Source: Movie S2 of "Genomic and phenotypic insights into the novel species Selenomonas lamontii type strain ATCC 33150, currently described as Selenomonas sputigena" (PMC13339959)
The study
The authors compare the genomes and laboratory traits (growth, aggregation, biofilm, swimming, chemotaxis, acid tolerance) of two strains of Selenomonas, anaerobic crescent-shaped gram-negative bacteria with a flagellar bundle on the concave side of the cell: ATCC 33150 and S. sputigena ATCC 35185.

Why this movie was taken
It is the representative recording of ATCC 33150 (called S. lamontii by the authors) for the motility comparison; Movie S1 is the ATCC 35185 counterpart. Cells were grown to mid-log phase, diluted to about 1 million bacteria in 10 µl PBS (the caption and methods say PBS; the results text says TYGVS broth) and filmed promptly. Single panel, label-free dark-field, 40× objective: bacteria appear bright on black. Such movies were tracked for cell velocity; non-motile cells can also be carried by capillary flow, which the authors subtracted. Methods state 15-second recordings; no clock is printed. About half of the file's frames are duplicates. Scale bar 200 pixels, with no micrometre calibration given.

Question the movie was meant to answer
Do the cells of this strain move under these conditions, and if so how, how fast, and what fraction of them?

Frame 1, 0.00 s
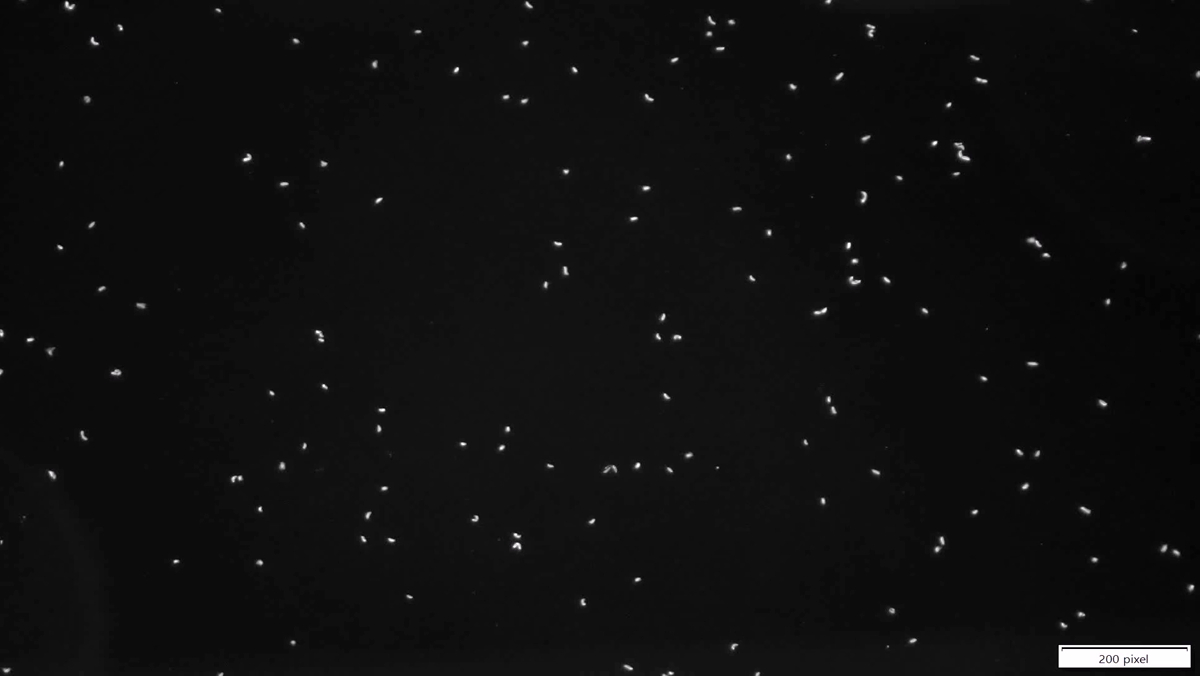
These are *Selenomonas* cells, curved gram-negative anaerobes from the human mouth, suspended in buffer so that each can show whether it swims. In motile selenomonads, rotary motors in the envelope, driven by an ion gradient, turn a tuft of flagella rooted mid-cell on the concave side. Because thrust comes from the flank rather than a pole, such cells typically roll or tumble as they advance. The recording tests whether ATCC 33150 does this, and in what fraction of cells. PBS supplies no fermentable carbon, so swimming would have to draw on reserves carried over from growth, and air exposure may also strain these anaerobes.

Now, somewhat over a hundred cells lie dispersed, mostly singly, with no large aggregates, so most are free to move independently. Some show the crescent outline, while others look like short rods or dots, probably crescents seen from other angles. A few are joined in pairs or S-shapes, which fits unfinished division in a mid-log culture, though chance contact could look the same. Most are sharply focused, so they share a shallow layer, possibly near the glass. Flagella are not resolved, and one frame cannot separate swimming from Brownian jiggling or capillary drift; displacement and turning must decide that.

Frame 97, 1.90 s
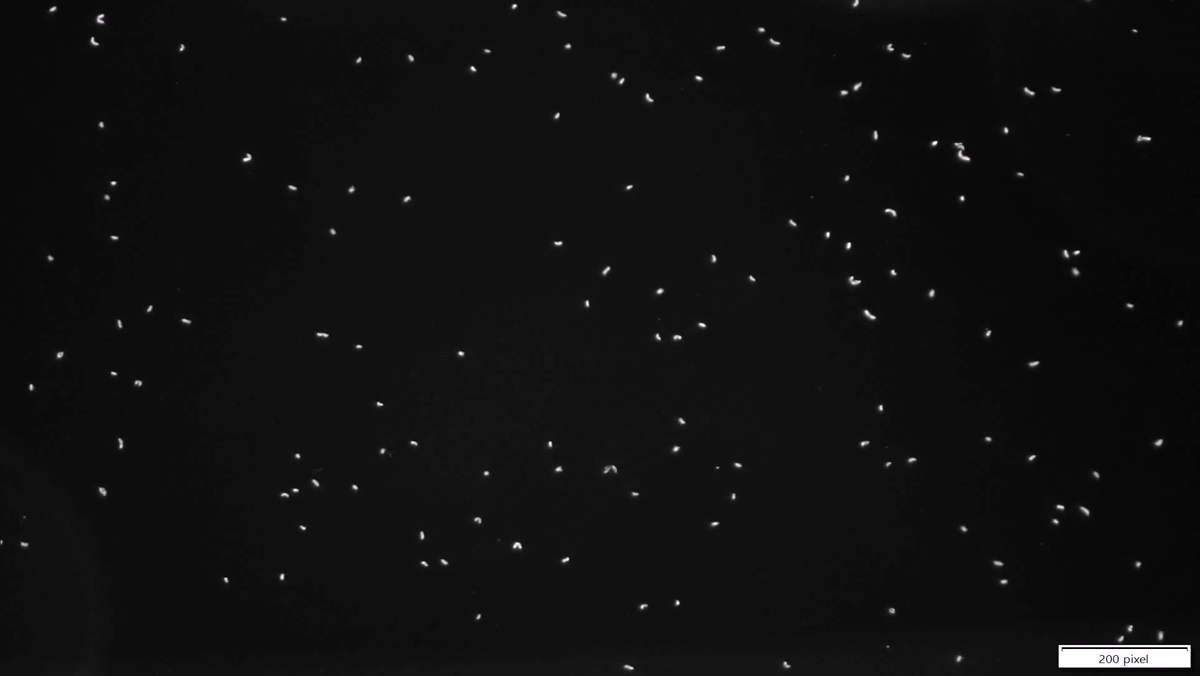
Flagellar motors are already driving many cells, and they do so across the whole field. Capillary flow carries the suspension toward the right and slightly down, so cells that circle or turn back must be spending their own energy. About 18 of some 120 unattached cells make a sustained run within the first 1.5 s. At least four of them, spread from the lower left to near the downstream edge, turn through a full circle or more, all clockwise. The fastest cover more than one scale bar per second, whereas the smoothest drifters glide at about 0.2.

More than half of the unattached cells neither run far nor glide; they jerk about as the stream carries them. The smooth drifters feel the same Brownian kicks yet scatter much less, so weak or unsteady flagellar activity is the likelier cause, although differences in cell size or height above the glass may contribute. About one cell in six stays put, probably stuck to the glass.

Two large crescents in the right half turn clockwise as they drift, one by nearly two full turns and the other by about two thirds of a turn. Such one-way turning favours flagellar torque over Brownian rotation.

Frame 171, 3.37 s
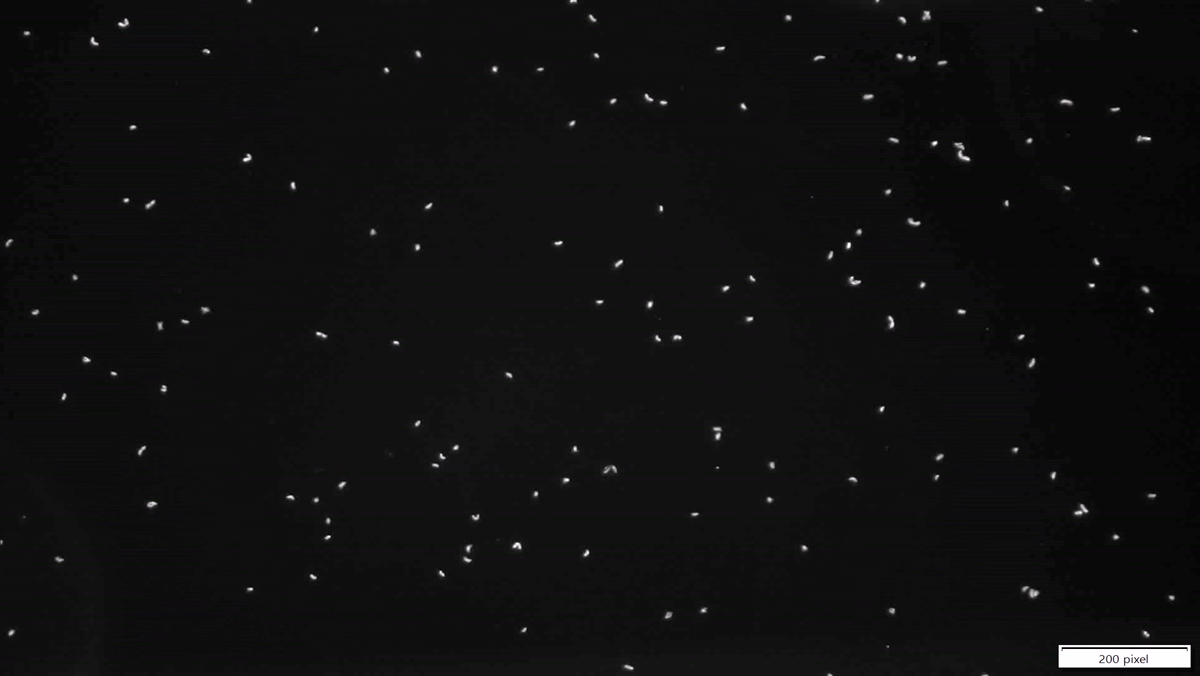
Swimmers keep looping away from the stream. The clearest leaves a cluster of three near the right edge and sweeps around a clockwise arc, ending up heading back against the flow. It covers about 1.3 scale bars in 1.5 s, while most cells are carried only 0.2-0.35. A second cell near the lower large crescent nudges upstream, idles for about half a second, then darts downstream and swings back. A third probably cuts steeply downward across the flow. In the left part of the field another swimmer dives, runs downstream, bends up and comes back over the top, an anticlockwise loop of about one bar. Clockwise turning is therefore usual but not obligatory.

Flagellar bundles presumably drive these cells, perhaps pausing or reversing between bursts, so motors remain energised in this suspension. The lower large crescent turns about 220° clockwise and the upper one about one and a half turns, both while travelling only about 0.2 bar. This suggests flagellar torque without much effective propulsion, though wall contact could contribute.

Over this 1.5 s roughly one unattached cell in nine makes a sustained run. Most of the others jerk along with the stream rather than glide smoothly, so a count of runs probably understates how many have working motors.

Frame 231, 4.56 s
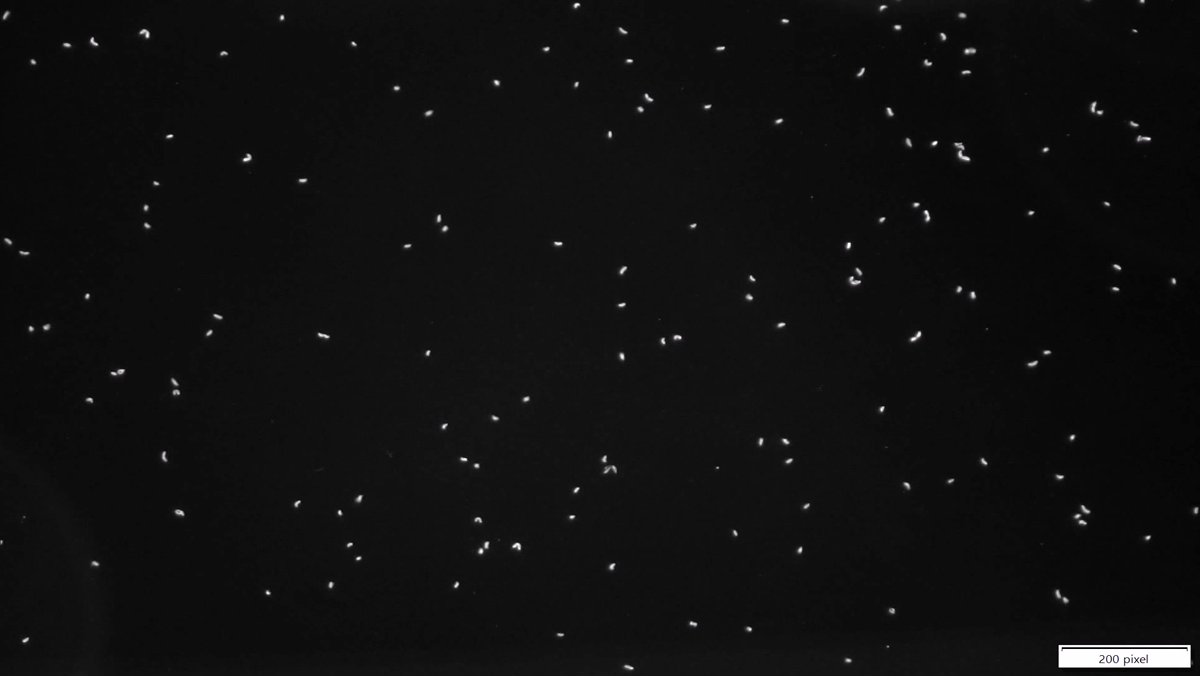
Cells keep swimming, mostly along curved paths. The clearest, in the lower right of the field, drifts among passengers, then runs a full clockwise loop and returns almost to its starting point after 1.2 s, a path roughly one scale bar long. Flow carries neighbours only one way, so this cell must be spending its own energy. Other cells sweep clockwise arcs in the upper left, the lower left and near the downstream edge, and no long run bends the other way. Swimmers near a wall commonly circle, as *E. coli* does, clockwise beside a solid surface [PMC4438609]; an off-axis flank bundle could also bend the path.

Another cell moves upstream, pauses, then darts downstream and slows, while one probably crosses the stream to join two stationary crescents. Motor reversal or bundle reorganisation could explain such changes.

The two large crescents each turn about 240° clockwise, the lower one while advancing 0.2 bar, about as far as ordinary passengers. Persistence in one sense argues against Brownian rotation and favours flagellar torque, though flow or wall contact may contribute.

At least four of roughly 25 cells in the lower right leave the stream. Across the whole field about one unattached cell in nine runs over a similar time, so this region is only moderately livelier than the rest.

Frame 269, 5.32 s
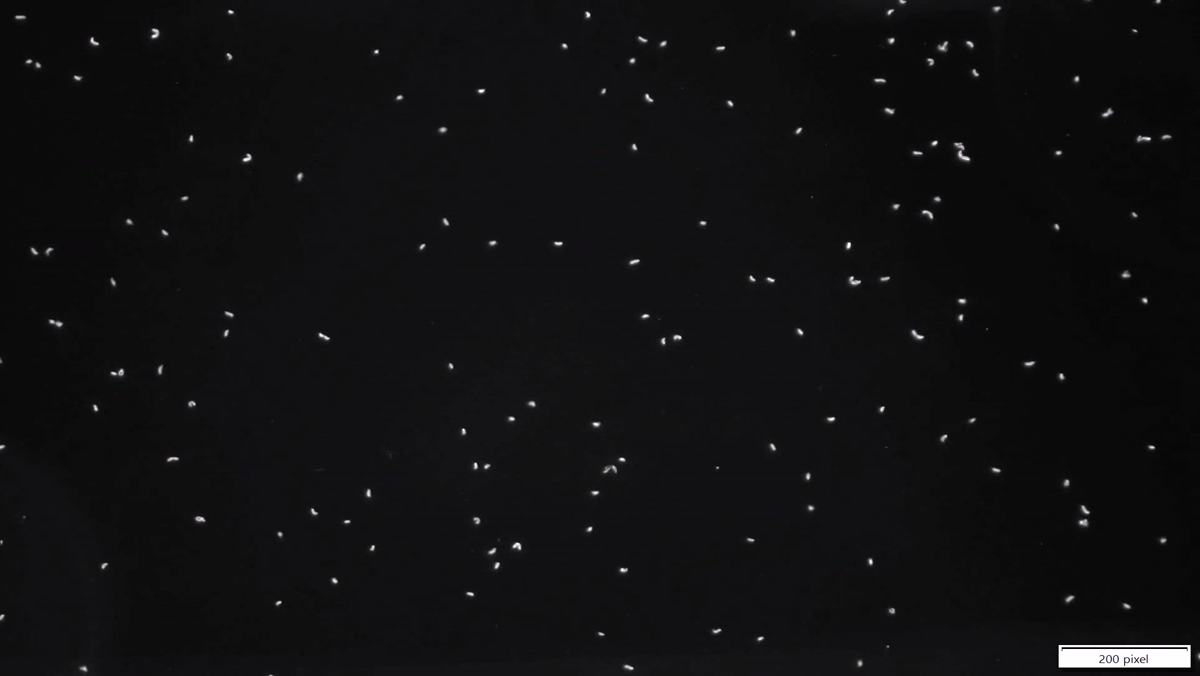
Swimming continues across the field, with the right-hand part the liveliest; about six of roughly 25 cells there move independently. Two cells, one drifting and one nearly still, approach each other and both move up across the stream; one covers about 0.6 scale bar in 0.8 s, against 0.1-0.2 for most passengers. Another cell swims out about 0.3 bar from the lower-right cluster, turns and returns against the flow within about 0.5 s, so that cell is not firmly stuck. Two more sweep through arcs. In the middle of the field a swimmer runs down across the stream and hooks back upstream over about 0.7 bar, and in the left part several cells trace short loops or head against the flow.

The longer bends here are all clockwise. Shared handedness suggests a common cause, probably bundle rotation acting near one surface, rather than random turning. Because flagellar bundle and body counter-rotate, drag at a wall can steer a swimmer into curves.

The lower large crescent turns about 75° more clockwise without advancing, more slowly than before, and the upper one hardly turns at all. Brief contact with the glass could hold both back, with motors perhaps still supplying torque.

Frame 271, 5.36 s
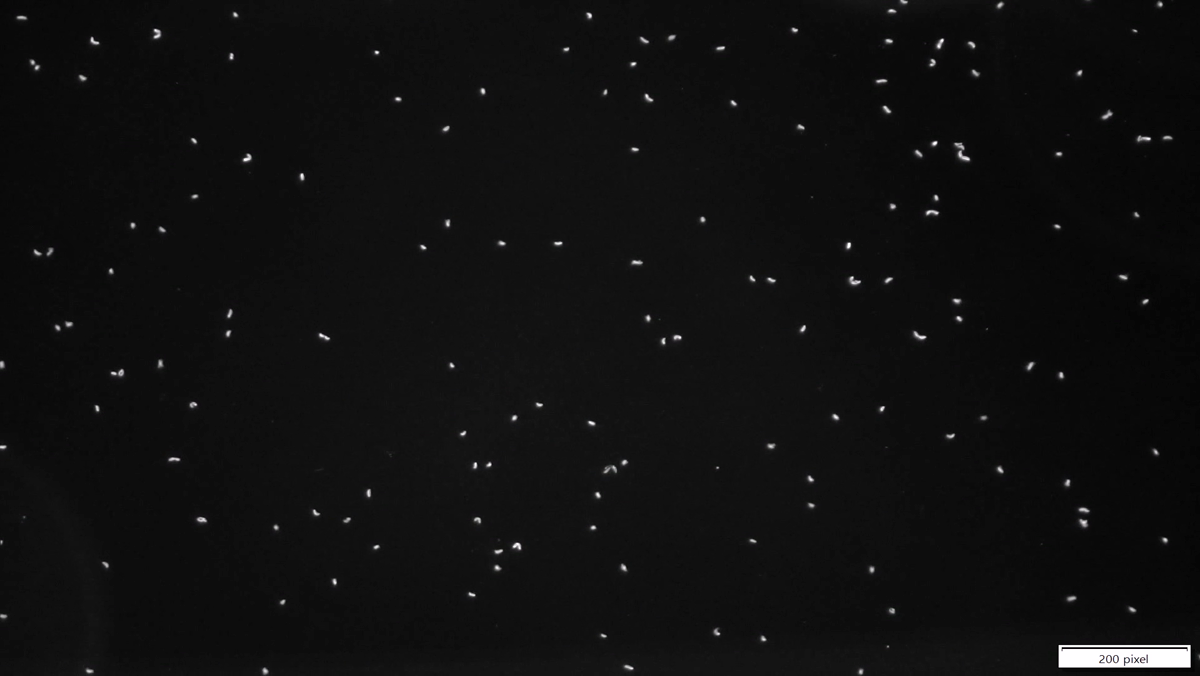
Flagellar motors are moving and turning cells in the left part of the field too, even over this very short interval. One cell moves about 0.05 scale bar upward across the stream while its outline shortens from rod to dot, as if tipping toward the viewer. Another edges upward, whereas a third advances by a similar small amount downstream. A nearby hooked cell and a long rod stay put, so the field has not simply shifted.

Two touching cells separate slightly as both reorient. This pair was probably in chance contact, although a final division break is possible.

One rod swings through roughly 90° almost in place while its close neighbour barely changes. Flagellar torque on a loosely held or poorly propelled cell would explain this better than uniform flow, though two frames cannot exclude out-of-plane tumbling.

Even ordinary drifters step about half as far again as usual here; the recording's frames are unevenly spaced or updated, so these steps should not be converted to speeds.

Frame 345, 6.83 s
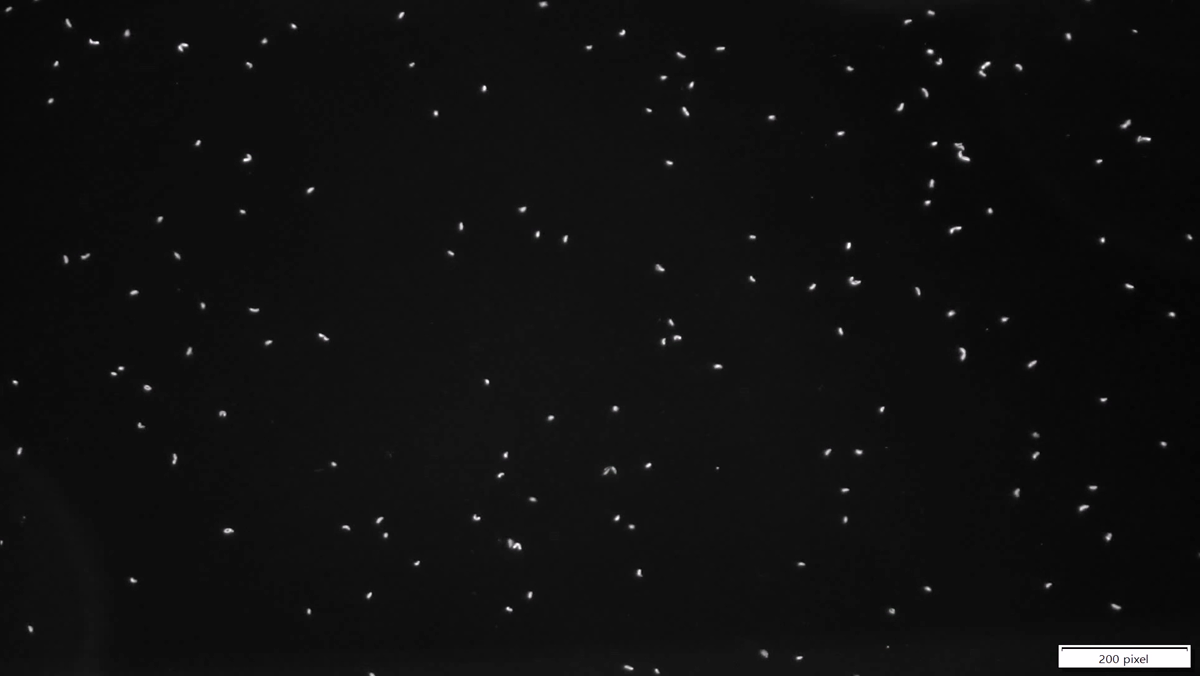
Swimming continues in loops, and the shared clockwise turning gains support. One cell in the upper middle field runs downstream, bends across the flow, heads back against it and then climbs beside a drifting cell, covering about 1.5 scale-bar lengths in 1.5 s. Farther right, one of two neighbours travels upstream, hesitates, then sweeps over and back almost to its start, a path of about one bar. Most passengers drift only 0.2-0.4 bar. A consistent turning sense fits flagella and body counter-rotating near a wall, though a skewed bundle could contribute.

One drifter reorients, then stops for the last half second or more while neighbours pass. It probably caught on the glass, although swimming that balances the flow would look similar.

The two large crescents on the right keep turning clockwise, the upper one by nearly a full turn and the lower by about two thirds, while the stream carries them 0.2-0.4 bar like other cells. Free travel makes firm tethering unlikely. Sustained turning in one sense favours flagellar torque over Brownian rotation, with shear or wall drag as possible helpers.

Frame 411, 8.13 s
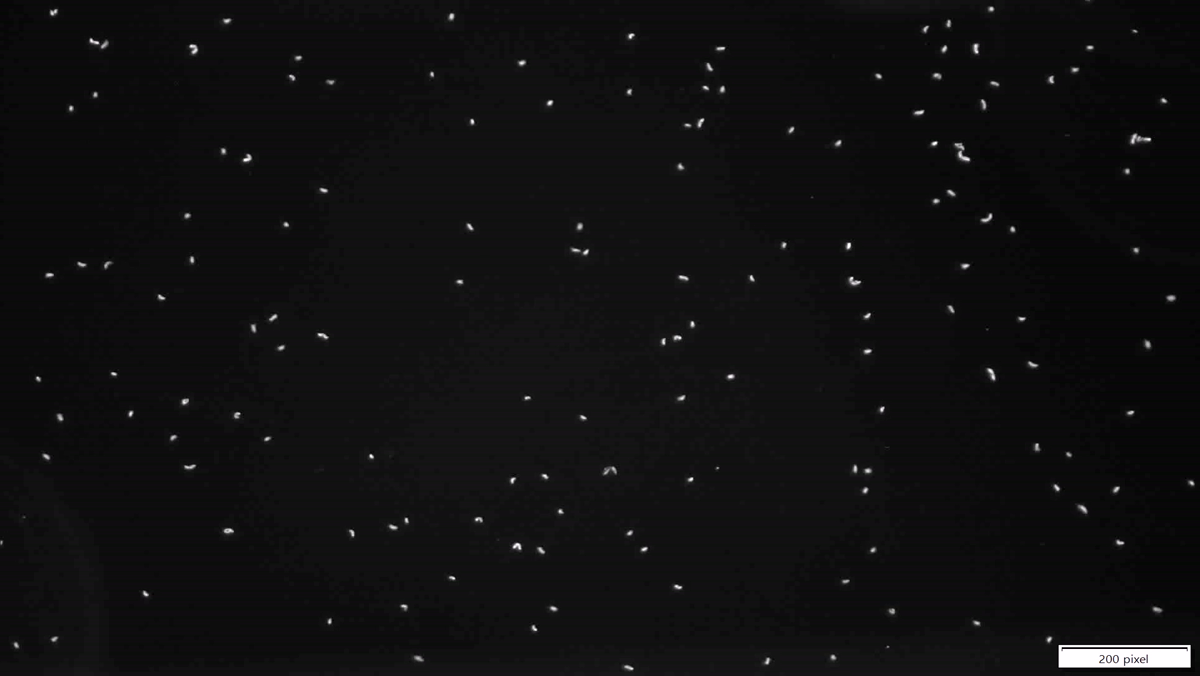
Swimmers keep moving in two modes: a smooth loop, and an out-and-back run. Near the two large rotating crescents, one cell heads upstream, swings up past a drifting neighbour and runs back downstream. It traces a clockwise arc about one scale bar long in 1.3 s. In the left part of the field another cell runs downstream and curves clockwise until it heads down and back upstream, also about one bar, so vigorous swimming is not confined to the right.

Upstream of the large crescents, a second out-and-back cell advances, pauses about 0.2 s, darts up across the flow, then doubles back down and against it. Motor reversal or bundle reorganisation could do this, though a tight turn between frames is possible. It travels about 0.8 bar yet ends only 0.1 bar from its start, like a passenger. Counts based on net displacement therefore miss swimmers.

Contact has mixed outcomes. One cell slows beside a stationary cluster, then moves on, and another drifts away from two stationary crescents. Near the right edge, a third meets a stationary rod and stays, probably through adhesion. The two large crescents turn further clockwise, the lower by nearly a full turn and the upper by about half, while the stream carries them about 0.3 bar, as far as ordinary passengers.

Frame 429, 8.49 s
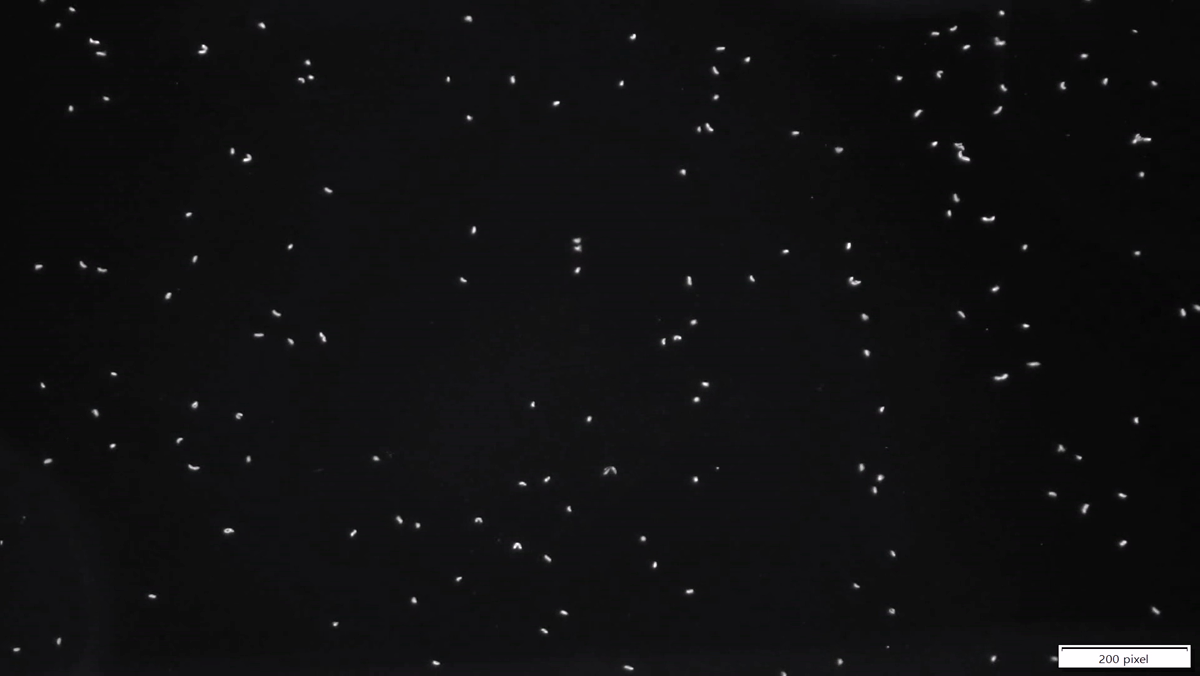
Several cells swim in short bursts, and one encounter shows that contact need not lead to adhesion. Near the downstream edge, a cell barely moves at first, then darts up across the flow, covering about 0.3 scale bar in a quarter second to reach a neighbour. Their outlines merge briefly, then two cells separate farther downstream, with identities uncertain. They may have collided weakly or only crossed in projection.

Close to the large rotor, another swimmer surges downstream and bends across the flow, repeating the clockwise bias. A mid-field cell makes about 0.2 bar upstream, and one at upper left runs about 0.27 bar downstream, whereas typical passengers move only about 0.05 bar. Motors therefore remain energised in cells across the field.

The large rotor turns roughly 100° clockwise while advancing less than 0.1 bar. The other large crescent turns more modestly almost in place, so transient wall contact is possible despite its earlier drift; flagellar torque could contribute to either rotation.

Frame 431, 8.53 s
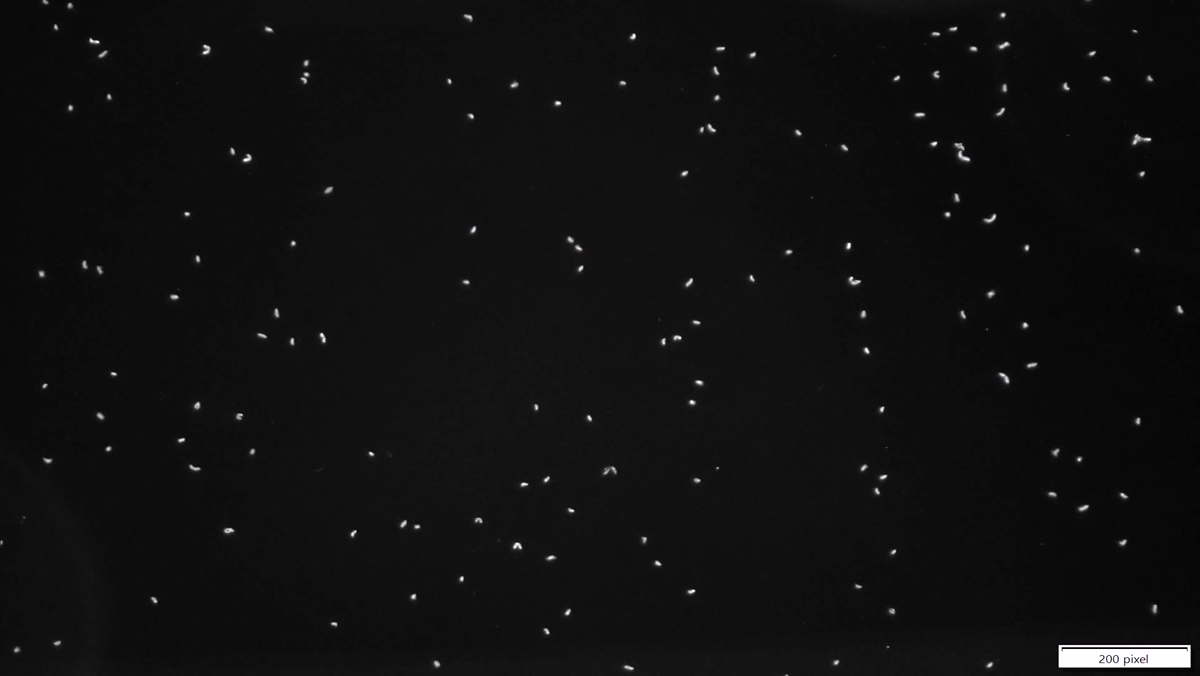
Propulsion and cell rotation both continue while attached cells provide a fixed reference. The branched cluster near the downstream edge, the crescent pair below the upper-right group and several bright cells elsewhere hold position, yet about ten scattered cells shift 0.02-0.05 scale bar upstream while typical drifters move about 0.01 downstream. One of two touching cells in the mid-field slips upstream and their outlines separate. Brief Brownian steps cannot be excluded for each cell, but the size and spread of these moves favour active motors.

The large rotor tilts steeply while advancing only slightly, and its hollow side now appears to face the opposite flank. A simple clockwise turn would not easily do this; the cell probably also rolled about its long axis, as a flank bundle could cause. The other large crescent rocks back by about 25° anticlockwise, too small and brief a movement to count against the clockwise bias.

Of the two cells that met at the downstream edge, one remains and the other has probably left the field.

